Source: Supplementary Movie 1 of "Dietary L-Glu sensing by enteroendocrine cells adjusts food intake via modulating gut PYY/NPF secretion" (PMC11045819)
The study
The authors genetically manipulate hormone-secreting enteroendocrine cells in the gut of adult mated female Drosophila and test what these cells, and the neuropeptide F (NPF) they make, do in feeding.

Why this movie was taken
It shows the Manual Feeding (MAFE) assay on individual flies. Two panels side by side: left, control (tap1.3-B-Gal4>attp empty); right, tap1.3-B-Gal4>NPF RNAi, in which NPF is knocked down in a subset of gut enteroendocrine cells and not in the brain. Flies were 3-5 days old, kept at 25 °C and fasted for 36 h. Each was fixed in a 200 µl pipette tip blocked with cotton, with the head and proboscis exposed. A glass capillary holding 5 µl of 5% sucrose with blue dye is offered repeatedly until the fly fails to respond to ten food stimuli in a row. Colour video, no fluorescent marker; the blue is the dyed food. Genotype labels are printed in some frames. No clock or scale bar is visible in the frames supplied; playback speed is not stated, and many frames are repeats.

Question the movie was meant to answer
How does each fly respond to the offered food, for how long does it feed, and do the two genotypes differ?

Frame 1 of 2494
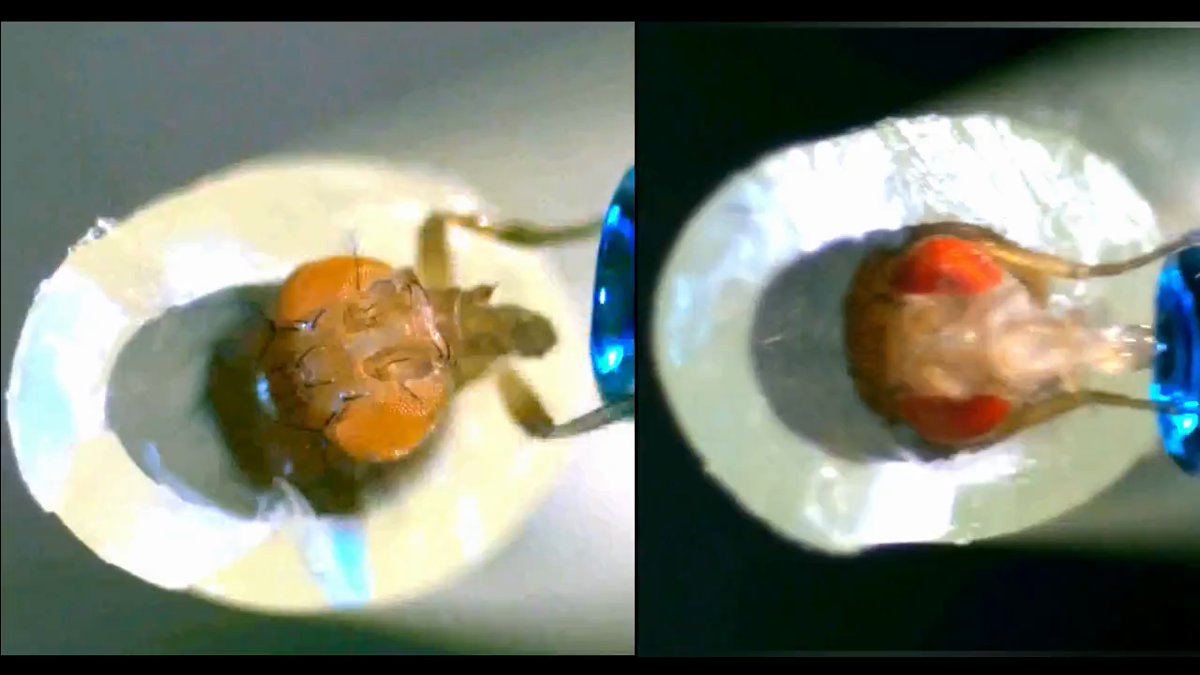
Each panel shows a hungry fly's feeding circuit reduced to its exposed parts: head, forelegs and proboscis, with the body held in the pipette tip. In flies generally, sweet-sensing neurons in the leg tarsi and labellum detect sugar and drive motor neurons that extend the proboscis. The labellum then opens and the cibarial pump in the head draws liquid in. Fasting raises sugar sensitivity, while signals from the filling crop and gut, together with circulating hormones, end the meal. Enteroendocrine cells sense gut contents and release peptides such as NPF. Knocking NPF down in a subset of these cells, while sparing the brain, asks whether gut NPF helps set when a fly stops eating.

Both flies are already responding to the sucrose. The control's forelegs reach the capillary and its proboscis is partly extended, but a gap remains between labellum and food, so it is not drinking at this instant. The knockdown fly's forelegs also reach the capillary, and its extended proboscis meets the food, consistent with drinking, although swallowing cannot be seen. One frame does not establish a genotype difference, because the offers may not be synchronised. The duration and persistence of contact will be more informative.

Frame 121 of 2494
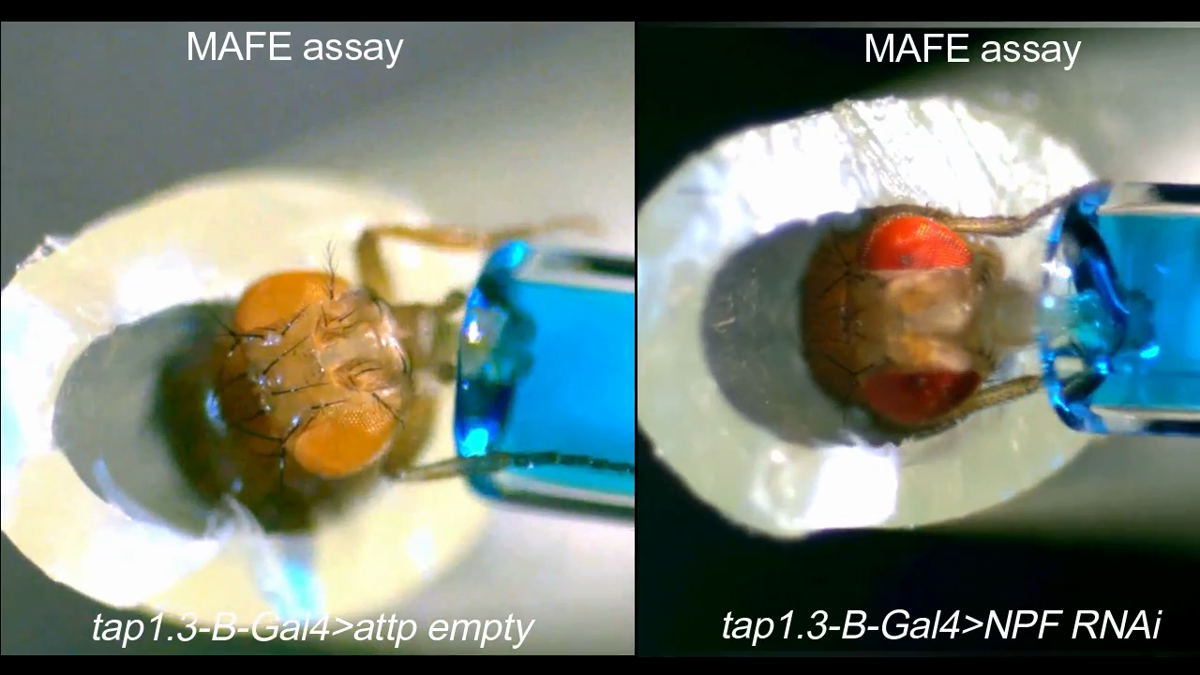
Both flies have moved from first response to sustained feeding posture. The control fly, which had not reached the food before, now has its proboscis extended with the labellum inside the capillary mouth, and it holds this position through the rest of the interval. The knockdown fly also keeps its proboscis out, with its labellum in the sucrose for most of the interval; contact is harder to judge in moments when the capillary shifts. Both keep their forelegs on or beside the glass.

Holding the proboscis out, instead of touching and withdrawing, suggests that labellar sweet neurons are continuing to drive the extension motor neurons, and probably the cibarial pump. Intake cannot be measured here, because the pump and the receding end of the food column are not visible.

The genotypes look alike so far. After 36 h of fasting, hunger probably dominates early in a meal, so this similarity says little about gut NPF. If NPF from the gut helps limit feeding, a difference should appear later, in when each fly stops.

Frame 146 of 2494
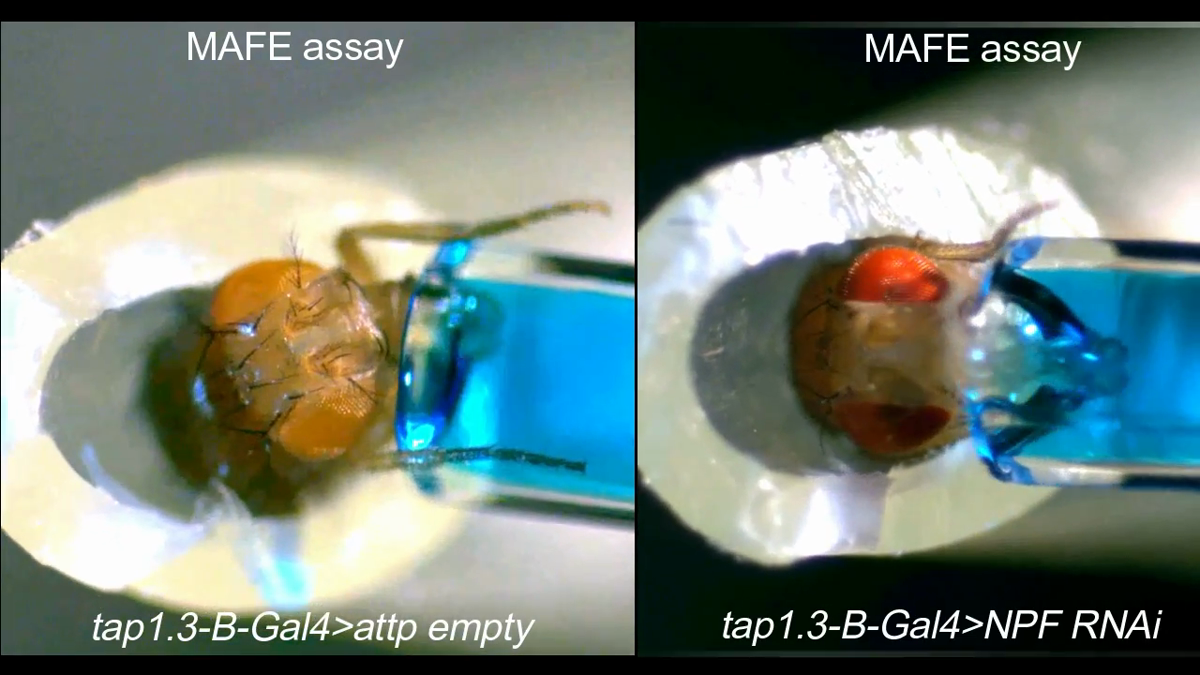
Both flies keep feeding, and neither shows a stop response. As the capillary is brought closer to the head, the control keeps its labellum in the sucrose and its forelegs along the glass. The knockdown fly also leaves its proboscis out, and it now sits well inside the capillary mouth, with the food surface bent inward around its tip. The closer fit comes mainly from movement of the capillary, so it is not evidence of a stronger extension or greater appetite in the knockdown.

Tolerating this shift without withdrawing suggests that sweet taste input from the labellum still outweighs both the mechanical disturbance and any early fullness signal. The bent food surface shows that the knockdown fly's mouthparts are in contact with liquid, but it could reflect the proboscis pushing in, and so cannot show swallowing or volume. The genotypes still behave alike, and any role of gut NPF in ending the meal remains untested.

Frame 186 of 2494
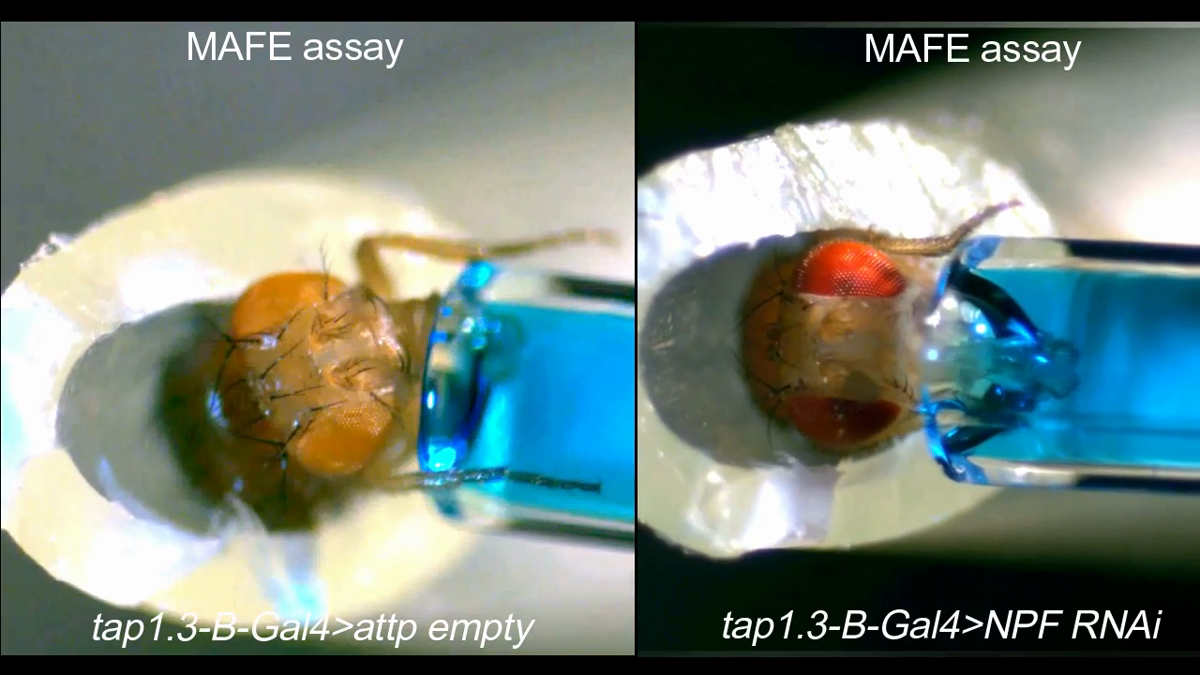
Both flies sustain the same meal, with no sign of satiety in either genotype. The control's labellum stays immersed as a rounded lobe just beyond the food surface, and the knockdown fly's proboscis remains extended with its tip in the liquid. Neither fly retracts it or pulls its forelegs from the capillary in the moments sampled. The head, pipette tip and capillary shift together in each panel, so these movements are handling and not the flies' own.

Unbroken contact suggests that labellar sweet input is still keeping the extension motor neurons active without marked taste adaptation or inhibition from a filling crop or gut. Pumping is likely but still not visible, so equal posture need not mean equal intake. The lack of a difference does not argue against a role for gut NPF, because feedback from enteroendocrine cells probably needs sugar to reach the gut and the peptide to be released first.

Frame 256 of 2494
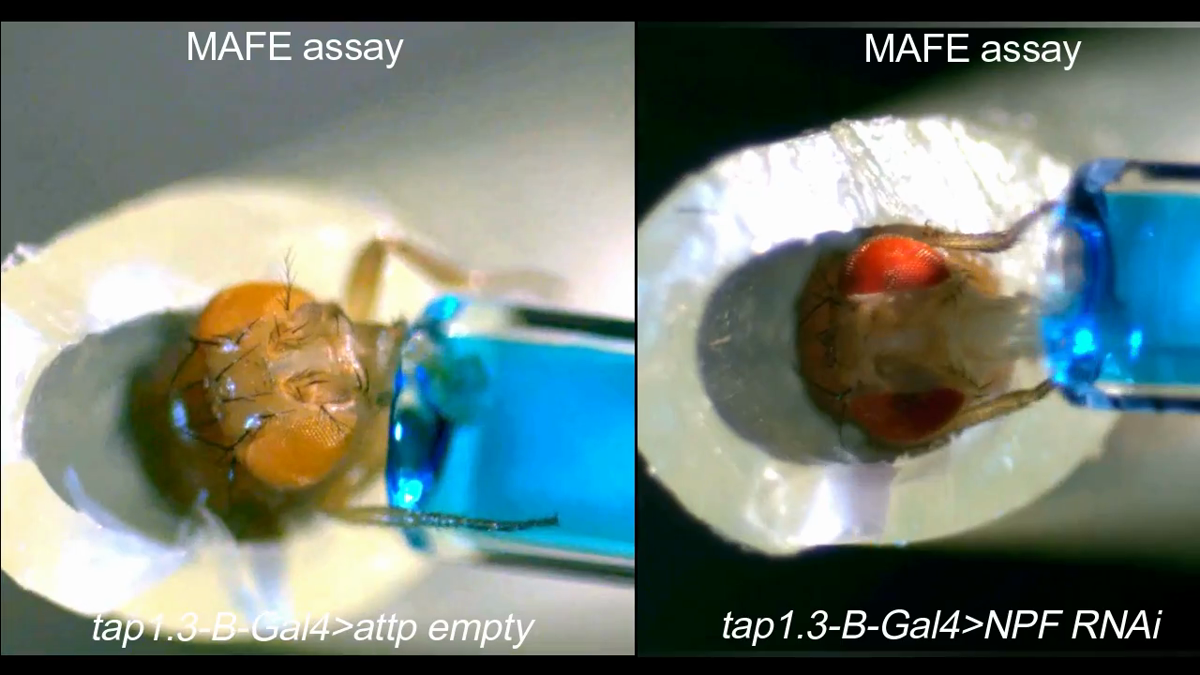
The knockdown fly keeps its feeding drive on while its access to the sucrose changes. The capillary first shifts sideways with the labellum still immersed, then draws away from the head. The fly does not fold its proboscis: the pale rostrum stays fully extended to the capillary mouth, and both forelegs now visibly reach the glass. The food surface no longer wraps deeply around the mouthparts, so the labellum sits shallower, and whether it still touches liquid is unclear.

The fly did not cause this change by withdrawing, so it is not a satiety response. Sustained extension suggests the proboscis motor neurons remain active, probably driven by labellar sweet taste and perhaps by tarsal input if the legs are touching sugar.

The control's labellum remains a rounded lobe in the food, with its forelegs along the capillary. Neither fly has ended its meal, so the genotypes still cannot be separated by feeding duration.

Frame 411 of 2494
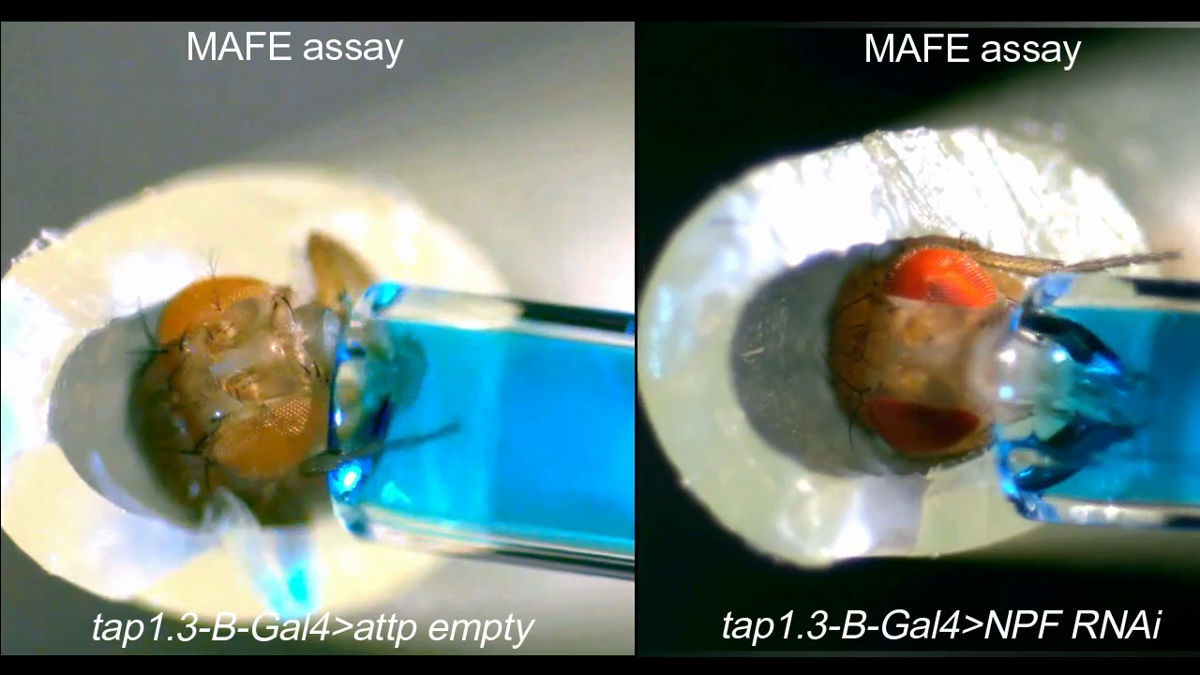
The knockdown fly loses the sucrose for a moment, folds its proboscis, and extends it again almost at once. Just after the last note the capillary stands clear of the head, and the dark labellum is drawn back close to the face. Within about five frames the glass is back, the mouthparts are in the food again, and the surface stays drawn inward around them through the current frame. The control's labellum remains immersed, even as its head and the capillary come closer together late in the interval, with a foreleg still lying along the glass.

The fold followed the capillary's withdrawal, so it probably reflects loss of labellar sugar input and not satiety. The immediate return shows that the proboscis extension reflex is still highly excitable, as expected early in a meal after a long fast. The control's access was not interrupted in the same way, so this is no genotype comparison. The food surface keeps a similar shape around the knockdown's mouthparts, so it gives no measure of intake. Neither fly shows satiety, and the effect of gut NPF loss on meal duration is still unresolved.

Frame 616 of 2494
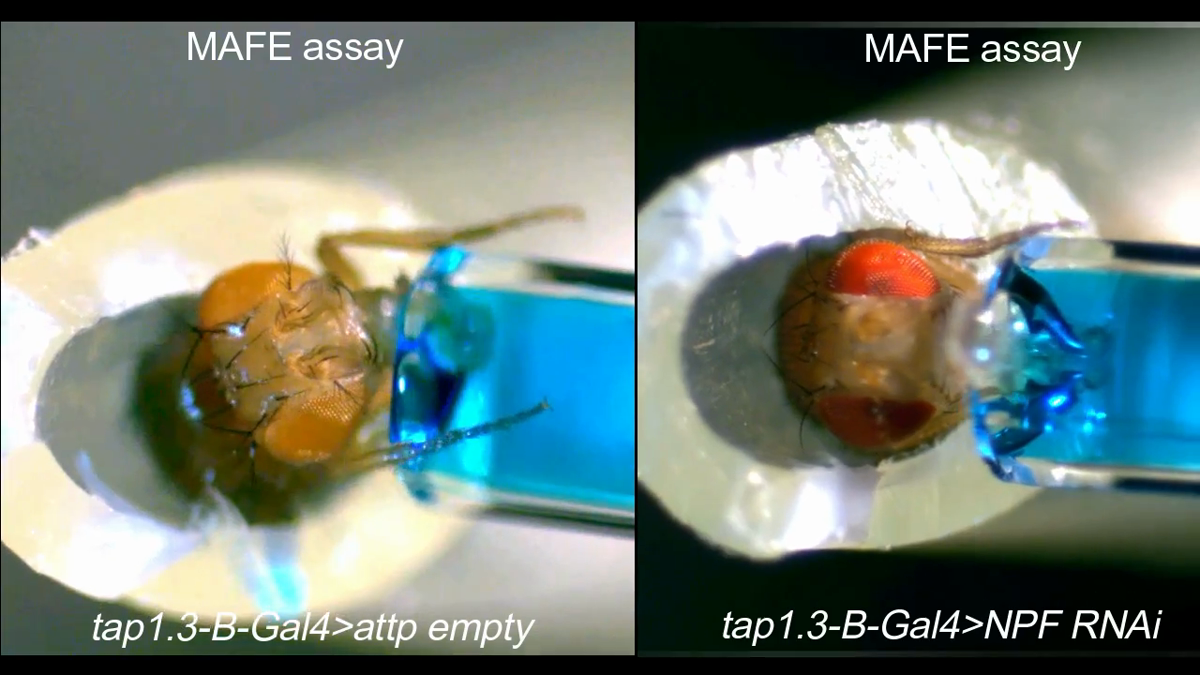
Both flies are still in the same meal, and neither genotype has switched feeding off. The control's labellum stays in the sucrose as a rounded lobe at each sampled moment, while its forelegs move independently of it: one foreleg changes its angle across the glass, and the other, bent beside the head at first, straightens forward along the capillary by mid-interval and stays extended. The leg motor system is therefore active without interrupting proboscis extension. This is probably postural bracing or tarsal probing, and is not a rejection response, because the labellum does not withdraw.

The knockdown fly keeps its proboscis extended through another sideways shift and return of the capillary, with the mouthparts still in the liquid. Labellar sweet input probably continues to outweigh mechanical disturbance and satiety feedback in both flies. With neither meal ended and swallowing hidden, the effect of gut NPF on meal duration remains open.

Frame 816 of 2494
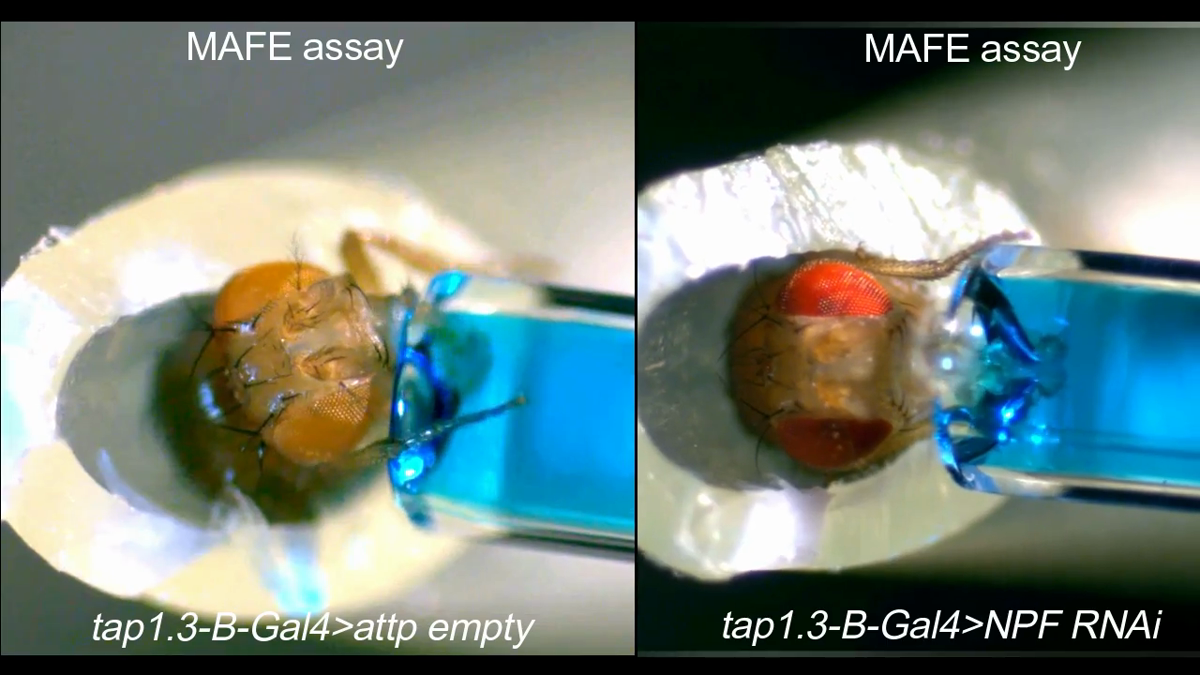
Both flies remain in the feeding state, and the only clear change is in the control's legs. Its labellum stays in the sucrose as a rounded lobe, even when the capillary briefly presses closer to the head and then eases back. Over the second half of the interval, the foreleg that had been stretched along the capillary flexes back beside the head. Its tip is out of focus, so loss of tarsal contact is uncertain, while the other foreleg still lies across the glass.

If that tarsus did leave the glass, labellar sweet input is probably enough to hold the proboscis out. Flexion could be a postural adjustment to the closer capillary or an early sign of waning engagement, but without labellar withdrawal it is not evidence of satiety.

The knockdown fly keeps its proboscis extended and its mouthparts in the liquid, with one foreleg reaching the rim. Neither meal has ended, so gut NPF's effect on duration is still unresolved.

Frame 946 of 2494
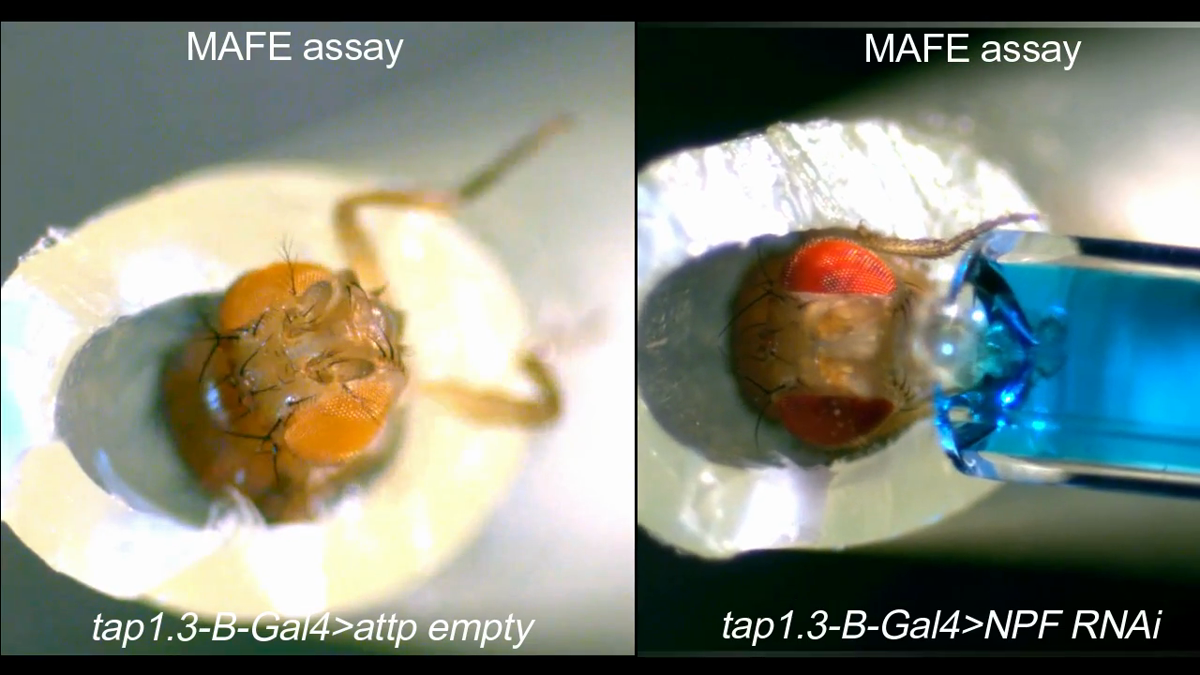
The control fly has ended its long feeding bout, giving the first clear difference between the two animals, and it lets go before the food leaves. Early in the interval its labellum still bulges as a rounded lobe beyond the food surface. With the capillary then close against the face, the lobe draws back, and the food surface smooths into a plain curve with nothing in it. Only after that does the capillary move away, with no extended proboscis across the gap, and by the current frame the glass is gone and the mouthparts are tucked beneath the head. The forelegs still reach out, first onto the glass and then into empty space, so the fly is not simply inactive.

Withdrawal with sucrose within reach suggests that the fly's own drive to the proboscis extensors fell, probably through rising satiety feedback or taste adaptation, although pressure from the close capillary may have contributed. One stop is not the end of a meal: 36-h-starved flies usually feed in several bouts in this assay (PMC4687088), so satiety needs repeated refusals when food is offered again.

The knockdown fly keeps its proboscis extended in the sucrose throughout. That fits a longer bout without gut NPF, but this is one fly per genotype, and intake remains unmeasured.

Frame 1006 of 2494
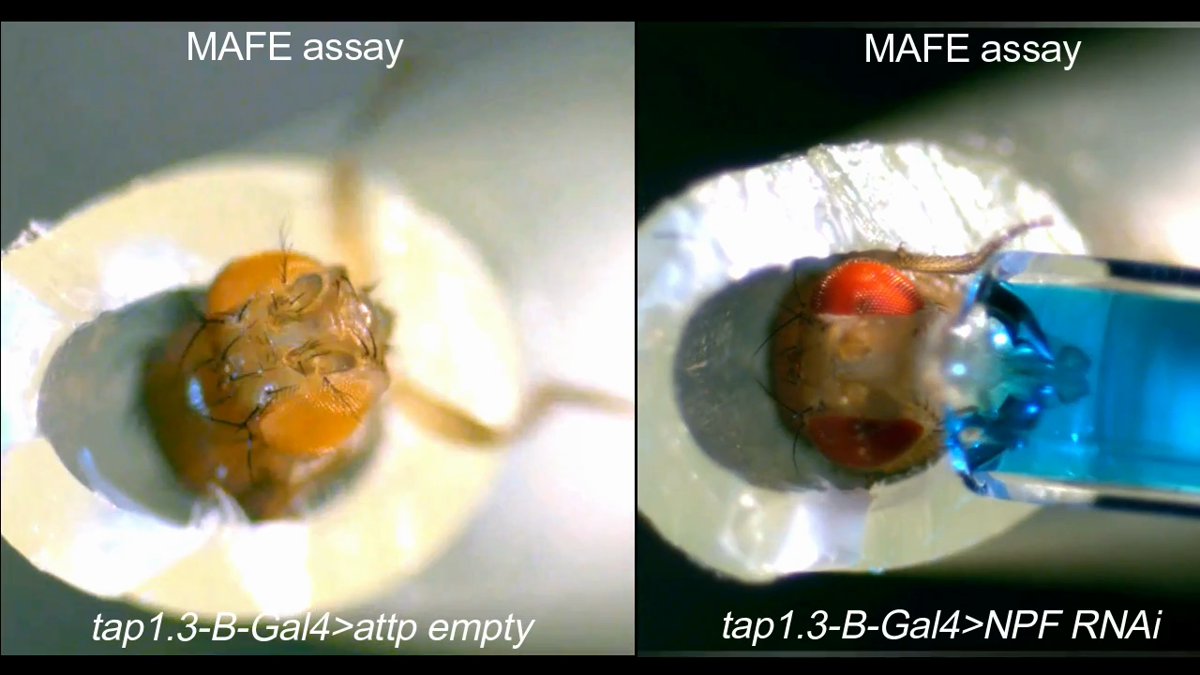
With no food in front of it, the control fly keeps its proboscis folded while its forelegs stay highly active. They sweep through empty space in changing postures, come together in front of the head late in the interval, then spread apart again by the current frame. The fly is therefore neither exhausted nor immobile, and proboscis extension is off while leg motor circuits are running. The sweeping could be searching for lost food or for a foothold, and the brief meeting of the legs could be the start of leg rubbing. In flies generally, both search and grooming can follow a meal. Because no capillary is offered, the folded proboscis is not a refusal, and satiety remains untested.

The knockdown fly stays in its bout, its proboscis extended into the sucrose and a foreleg resting at the rim. Labellar sweet input is probably still sustaining extension there. The contrast with the control now partly reflects unequal access to food, so it adds little evidence about gut NPF.

